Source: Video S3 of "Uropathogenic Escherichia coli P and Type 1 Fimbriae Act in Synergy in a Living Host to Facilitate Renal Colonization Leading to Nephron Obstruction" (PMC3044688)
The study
The authors slowly infuse uropathogenic E. coli (UPEC) into single superficial nephrons of the exposed kidney of living, anaesthetised rats, and follow infection by multiphoton microscopy. They test the roles of the bacterial attachment organelles P and Type 1 fimbriae, and how infection and filtrate flow affect each other.

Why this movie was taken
It images the site 8 h after infusion of LT004 (UPEC strain CFT073 expressing GFP+, fimbriae intact); the same infection was also filmed at 4 h. A bolus of small red fluorescent dextran (10 kDa) is injected intravenously at the start; it travels in blood and can be filtered by glomeruli into tubule lumens. Green: bacteria. Blue (violet over red): 10 kDa cascade-blue dextran co-infused with the bacteria, outlining the injected tubule. Cyan: Hoechst-stained nuclei. Earlier boluses were given, so some red may precede this injection. Non-infected tubules in the field serve as comparison. Single view, 78 frames, 80 s in total (about 1 s per frame). No clock or scale bar in the frames.

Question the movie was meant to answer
Where and when does the injected dextran appear in infected and non-infected nephrons and in the vessels around them, 8 h after infusion?

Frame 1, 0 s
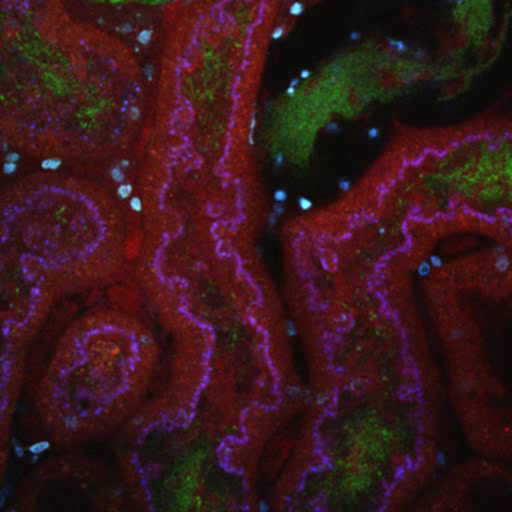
The field is living rat kidney cortex, where peritubular capillaries run between coiled tubules, mostly proximal by the look of their thick epithelium. Normally, glomeruli filter plasma into the tubule lumen, proximal cells reclaim most of the filtrate across their apical surface, and the capillaries carry it away. A 10 kDa dextran passes the glomerular filter readily, so the bolus tests two things separately: dextran in vessels reports local perfusion, and dextran in lumens reports filtrate reaching that segment.

Eight hours after infusion, UPEC have colonised the injected nephron extensively. GFP+ bacteria fill stretches of lumen in several profiles, probably loops of one coiled tubule. Co-infused dextran lines their apical border, consistent with binding or endocytic uptake by the epithelium. Profiles without this lining, at the right edge and lower left, are candidate uninfected comparisons.

The most damaged-looking site holds a dense bacterial mass in a dark space with no recognisable epithelial wall, only scattered compact nuclei. This suggests epithelial loss, and some nuclei may belong to recruited leukocytes, but Hoechst alone cannot identify them.

Most spaces between tubules are dark or dimly red, with one brighter capillary-like segment, so the bolus has not clearly arrived. The diffuse epithelial red is baseline, from autofluorescence or earlier boluses, and one frame cannot show whether blood is moving.

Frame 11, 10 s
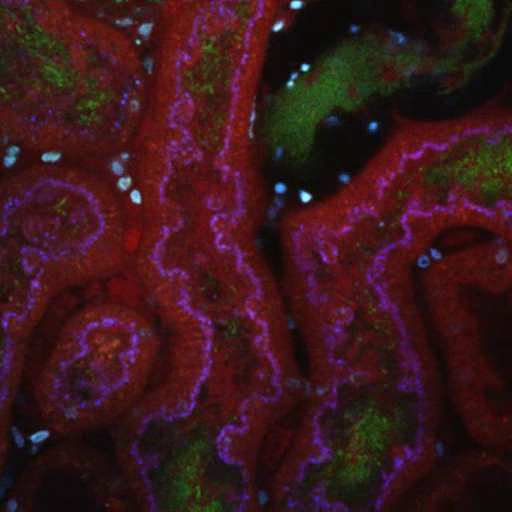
The bolus has not detectably reached this site in the first 10 s. Peritubular spaces, infected lumens and the candidate uninfected lumens at the right edge and lower left all keep their starting dextran level. This is not yet evidence of blocked flow, because the time of injection relative to the first frame is unknown and dye needs seconds to travel from vein to kidney. Filtered dextran would normally appear in lumens only after it brightens the vessels.

The brighter capillary-like segment keeps its position and intensity, so it probably holds dextran left from earlier boluses. Slow or stopped blood there is possible, but steady plasma label would look the same.

The bacterial masses, including the one in the damaged space, hold their outlines without drifting downstream. That argues against brisk washout of these masses, whether through adhesion, crowding or weak filtrate flow. Fine bacterial texture shifts slightly, but tissue motion and focus could account for this, so motility cannot be inferred.

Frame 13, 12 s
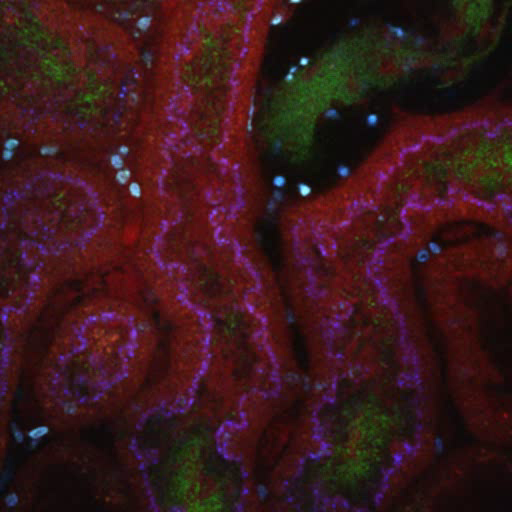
The bolus still has not detectably reached this site. Over these two seconds neither the peritubular vessels nor the lumens of infected and candidate uninfected tubules gain dextran beyond frame-to-frame variation, so perfusion and filtration remain untested.

The living kidney is sliding slowly in one direction across the field, a steady drift that began a few seconds ago rather than a back-and-forth pulse. Epithelial walls, nuclei and the bacterial masses all move together, so the bacteria are not visibly being carried along their lumens. The mass in the damaged space also keeps its place relative to the nuclei around it, as a packed or adherent mass would, though two seconds cannot rule out slow flow.

In the dimly labelled capillary space above the small oval infected tubule, dark patches keep their arrangement once this drift is allowed for. They could be blood cells excluding residual plasma dextran. Flowing cells would be expected to rearrange between frames, so this is a first, weak sign that blood there is not moving.

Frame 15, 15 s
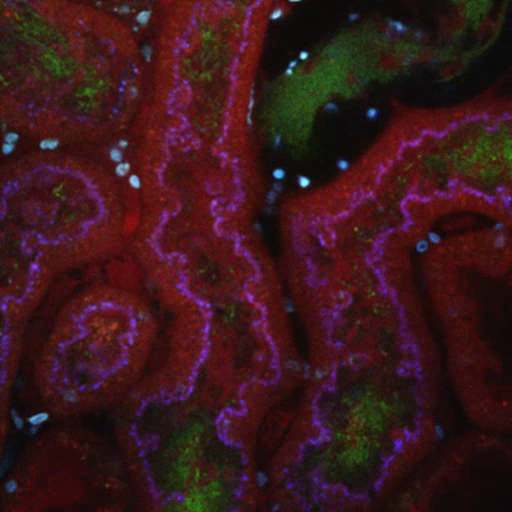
The candidate uninfected tubule at the lower left is probably receiving the first filtered dextran. Its lumen is still dark at 12 s, takes on a faint, fairly even label across its width at about 14 s, and is clearly brighter again at 15 s. A proximal segment would look like this as labelled filtrate arrives from its glomerulus, which probably lies outside the field. Two successive rises make noise unlikely, but the tissue is drifting, so a focal plane cutting more epithelium could still contribute; brightening beyond the epithelial level would settle this.

The infected lumens, the right-edge tubule and the peritubular vessels do not clearly gain dextran. If the lumen signal is filtrate, the bolus has already passed a glomerulus while the capillaries in this field remain unlabelled. Normally they would brighten around the same time or earlier, so their lag would hint at poor local perfusion, though it is too early to call flow stopped.

The bacterial masses move only with the surrounding tissue, again with no visible washout.

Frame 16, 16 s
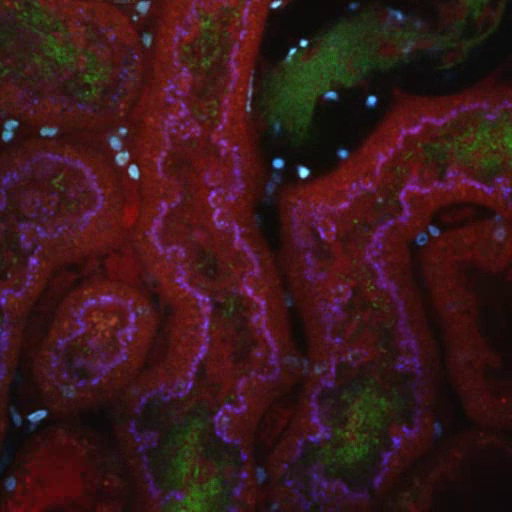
Filtered dextran has now reached the candidate uninfected tubule at the lower left: its lumen brightens again within a second and clearly outshines its own epithelium. This makes the focal-plane explanation unlikely, since a section through more epithelium should not exceed the epithelial signal. The bolus has therefore reached at least one glomerulus, crossed its filter and travelled down a working nephron, and the tubule's early, rapid filling fits a proximal segment.

The peritubular capillaries still show no matching rise, although blood leaving glomeruli normally supplies such vessels within seconds. Their lag now points more strongly to poor perfusion around the infected nephron, though a short delay remains possible. Infected lumens gain no clear dextran either. The right-edge and lower-right lumens also stay dark, so absence alone is not yet specific to infection; these segments may simply lie farther from their glomeruli.

The bacterial masses stay put relative to the shifting tissue.

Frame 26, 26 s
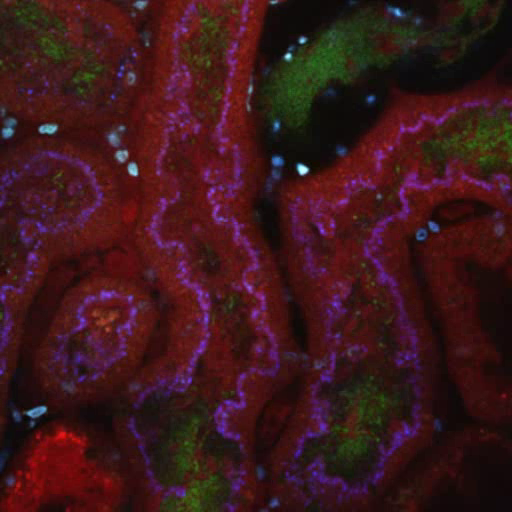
The working nephron at the lower left fills within about six seconds, and its luminal dextran peaks near 20 s and is already starting to fall. By 26 s it has lost nearly a fifth of its peak rise, as expected when the head of a bolus passes and less labelled filtrate follows. Meanwhile bright grains that appeared along the apical edge during filling stay bright. In other proximal tubules, filtered dextran is taken up by apical endocytosis into subapical vesicles [PMC8988037]. The grains probably reflect early binding or uptake, which supports a proximal identity.

The peritubular vessels still gain no dextran about 12 s after filtrate appeared. In the 4 h movie of this infection, perfused vessels brighten about 8 s before the first uninfected lumen, so a transit delay is now hard to defend and blood flow around the infected nephron is probably very slow or stopped. The residually labelled capillary segment changes little, as trapped plasma would.

The infected lumens receive no detectable pulse of filtrate, and their bacterial masses stay in place. Bacterial plugging, lost glomerular supply or both could explain this. The right-edge and lower-right lumens also remain dark, so the filtration deficit may extend beyond the colonised nephron, unless they are later segments.

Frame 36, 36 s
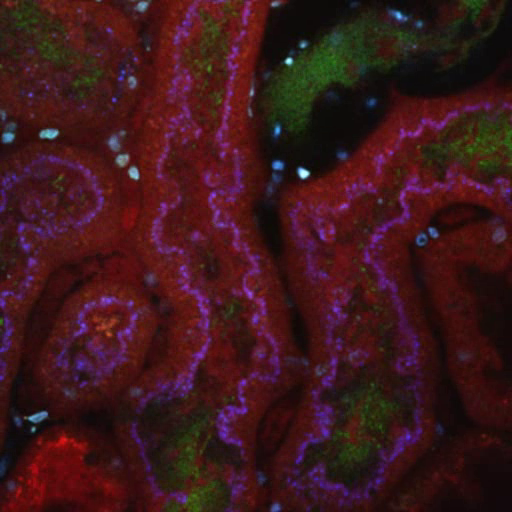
The working nephron at the lower left is past its peak and is clearing filtered dextran slowly. Its lumen dims by about another tenth over these ten seconds, after the quicker fall that followed the peak near 20 s, while the brighter apical rim largely persists and stands out more. This is what continuing filtrate flow would produce: the labelled fluid moves downstream and is diluted by less labelled filtrate, while dextran held at the brush border or in early endosomes stays behind. A small focal shift could contribute, but the retained rim supports the earlier reading of a proximal segment taking up dextran.

The infected lumens still show no pulse, so the bolus is not merely a few seconds late there. The surrounding vessels also stay at baseline, and the residually labelled capillary segment neither brightens nor clears, which further favours stagnant plasma and local perfusion failure. The right-edge and lower-right lumens remain dark, leaving their status unresolved. The bacterial masses stay in place, with no visible washout.

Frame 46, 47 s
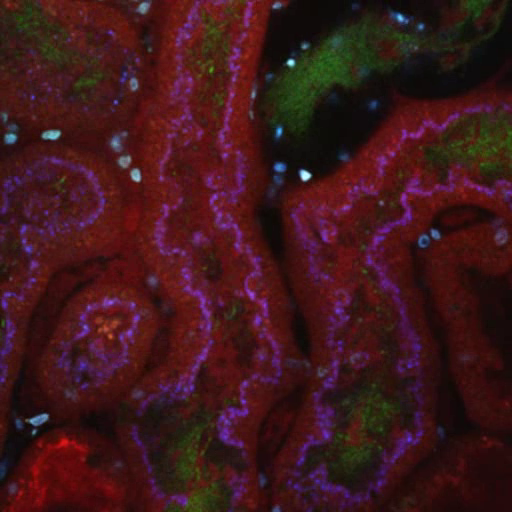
A second uninfected-looking tubule, at the lower right, begins to receive filtered dextran at about 40 s. Its lumen had stayed near its starting level until 36 s and now gains an even, still faint label that strengthens frame by frame to 47 s. The grains along its apical edge were mostly present from the start, so the luminal rise is the better evidence. Filtrate arriving about 25 s later than at the lower left could come by a longer path, by slower flow, or through a later loop of the same nephron.

The lower-left tubule only edges down in this interval and still holds about two thirds of its peak luminal rise, with its granular apical rim bright. Clearance is therefore slow, as expected if plasma still supplies labelled filtrate after the bolus peak.

The infected lumens show no such arrival, and their bacterial masses stay put. The peritubular vessels also miss the pulse. In the space above the small oval infected tubule, the dark patches keep nearly the same arrangement, as stalled blood cells would, although their identity is uncertain. The residually labelled capillary segment dims slightly while nearby nuclei also look out of focus, so this is not good evidence of clearance.

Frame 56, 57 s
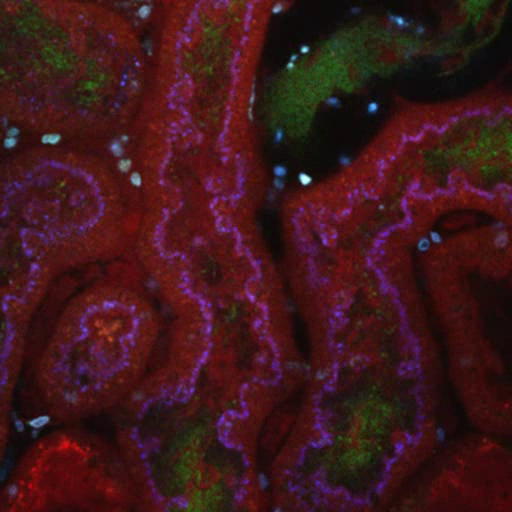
The tubule at the lower right is now clearly filling with filtered dextran. Its luminal gain more than doubles between 47 and 57 s, spread evenly across the lumen, and the grains at its apical edge brighten, which could be early uptake. The persistence of the rise across ten seconds, with no matching change in its wall, rules out a passing focal shift. Its earlier darkness therefore reflected delay, not failed filtration. The filling is much slower than the six-second rise at the lower left, as a bolus dispersed along a longer path or carried by slower flow would be.

The lower-left tubule continues to clear slowly, keeping about 60% of its peak luminal rise and its granular apical rim, as dextran bound or endocytosed by proximal cells would.

The infected lumens and peritubular vessels still show no pulse, now more than 40 s after filtrate first appeared. With a working neighbour on each side, the deficit looks local to the infected nephron and its capillaries, favouring blocked filtrate and stalled blood over a weak bolus. The bacterial masses remain in place.

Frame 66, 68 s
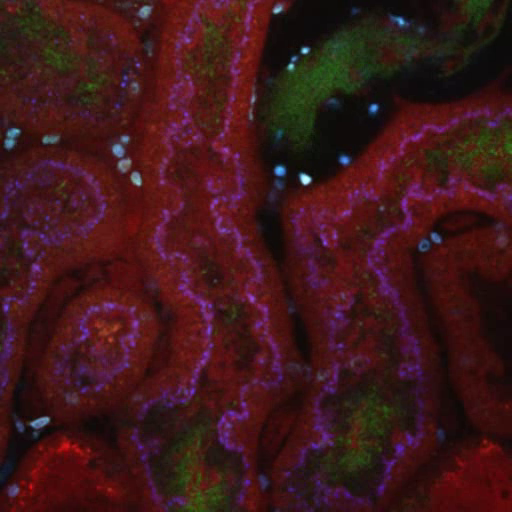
The tubule at the lower right keeps filling with filtered dextran. Its lumen brightens steadily through this interval, evenly across its width, and the grains along its apical edge grow brighter. They suggest brush-border binding or early endocytosis, as in other proximal tubules. Arrival here lagged the lower-left tubule by about 25 s, probably because of a longer path from a glomerulus, slower flow, or both.

The lower-left lumen declines only slightly and still holds over half of its peak rise, with its apical label retained.

Infected lumens and peritubular vessels show no pulse, even with working tubules on both sides, so a weak bolus cannot explain the deficit. Bacterial or cellular obstruction with local perfusion failure fits better. The infected loop beside the lower-left tubule and its neighbouring walls do redden a little, but gradually and together. Scattered light from the bright tubules, or slight dextran spread through the tissue, would do this better than filtrate flow. The right-edge tubule stays dark, leaving open a longer delay or impaired filtrate supply beyond the colonised nephron. Bacterial masses stay in place; a slight focal shift explains their changed fine texture and the newly bright nuclei.

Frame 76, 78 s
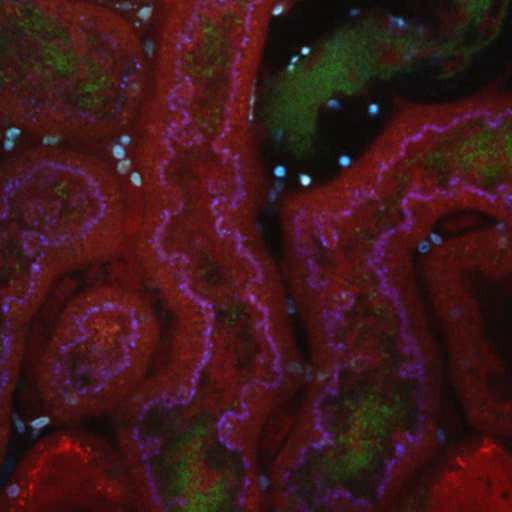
The lower-right tubule is still filling: its lumen brightens further and more evenly over these ten seconds, and its apical grains persist. It now carries more luminal dextran than the lower-left tubule, which keeps about half of its peak rise together with its apical label. Filtrate is therefore still moving dextran through both segments as their epithelium binds or takes it up.

The infected lumens approach the end of the movie without a filtered pulse, about a minute after dextran first appeared next door, and their bacterial masses never visibly wash away. Obstruction by bacteria and cell debris, loss of glomerular supply, or both remain possible. The peritubular vessels also stay at baseline, and the residually labelled segment neither fills nor clears in this interval, as expected if local blood flow has stopped. In other studies of this rat model, infection of a single tubule triggers coagulation in nearby peritubular capillaries, and segments where blood cells no longer displace the tracer can stay bright [PMC6916672, the latter seen in mice]. No clot marker is used here. The right-edge tubule stays dark, so its supply remains unresolved.

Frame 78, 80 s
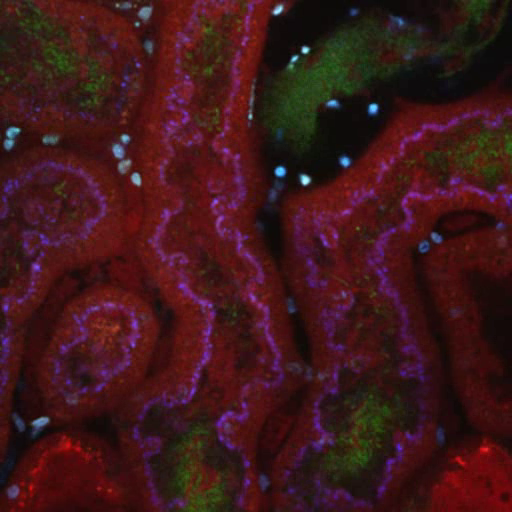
The system did not visibly change in these last two seconds. Filtrate in the lower-right tubule still carries dextran, its lumen evenly labelled with bright apical grains, while the lower-left lumen retains about half of its peak rise beside a brighter apical rim. The bolus was therefore filtered and delivered to both segments at different delays, whether they belong to two nephrons or one.

The colonised nephron still holds its bacteria and receives no detectable pulse of filtrate. The small changes in bacterial texture and apical outline go along with tissue movement and focus, so they show neither washout nor motility.

The peritubular vessels also stay at baseline, and the residually labelled segment is unchanged, which still favours stopped local flow. No vessel in this view ever showed the pulse, so the only perfused comparison is the 4 h movie of this infection, where vessels brightened strongly within seconds and their contents kept shifting. Here the dark patches inside vessels end much as they began. The movie cannot show whether vascular shutdown or luminal blockage came first. The right-edge tubule remains dark and unexplained.

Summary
In working nephrons, glomeruli filter plasma, tubules carry the filtrate, and peritubular capillaries remove what is reabsorbed. Here, 8 h after infusion, UPEC fill several lumens, probably loops of one nephron, and one mass lies in a space with no recognisable epithelial wall.

Filtered dextran enters the uninfected-looking tubule at the lower left at about 14 s, peaks near 20 s, then clears at first quickly and later slowly. About half of its peak luminal rise remains at 80 s. Bright apical grains stay, probably dextran bound or endocytosed by proximal cells. A second such tubule, at the lower right, begins filling at about 40 s, roughly 25 s later, and fills slowly to the end. The two could be separate nephrons or successive loops of one.

Infected lumens show no pulse of dextran and their bacterial masses stay in place. The visible peritubular vessels never show a pulse, and the dark patches within them hold their arrangement almost as steadily as epithelium does, consistent with stalled blood. The right-edge tubule also stays dark.

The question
Dextran appears in two uninfected-looking tubules, early at the lower left (16 s and 18 s frames) and late at the lower right (47, 57 and 80 s frames). It does not appear as a pulse in infected lumens or nearby vessels, which at 80 s closely resemble their 0 s state. The lower infected loop and the walls beside it redden slightly and gradually, which could be scattered light or slight spread through tissue.

The movie answers clearly for where and when filtrate arrives, since working tubules prove that the bolus was delivered and filtered. For vessels the answer is strong but indirect. No perfused capillary lies in this view, but in the 4 h movie vessels brighten several-fold from about 4 s, some 8 s before the first uninfected lumen, and the infected lumen there also gains dextran. By comparison, this site has lost both between 4 and 8 h, if the two movies are comparable. In this model, infection is known to trigger clotting in peritubular capillaries [PMC6916672], but no clot is labelled here. The movie cannot show whether blockage or vascular shutdown came first, or what happens after 80 s.

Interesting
1. In the infected lumens at the lower edge, bacteria form central masses separated from much of the apical border by a dark gap, yet they stay put. Bacterium-to-bacterium adhesion or matrix may hold them, or flow may simply be absent. In a proximal-tubule chip, UPEC lacking the Type 1 tip adhesin form microcolonies poorly under flow [PMC10117878]. Retention is clear, its cause here is a guess. Matrix stains, z-stacks and fimbrial mutants at matched flow would test it.

2. The right-edge tubule lacks the infusion label and visible bacteria, yet receives no filtrate. Vascular failure may extend to neighbouring nephrons, or it may be a later segment that fills after 80 s. Confidence is low. Longer imaging, segment markers and sham-infused kidneys would separate these.

3. The infected epithelium's apical border is folded, with ring-like protrusions, and reddish material fills much of the lumen upstream or downstream of bacterial masses. Swollen or shedding cells could help obstruct filtrate. The shape is clear, its cause uncertain, since collapse without filtrate pressure could look similar. Membrane and viability dyes, and comparison with ligated uninfected tubules, would test it.

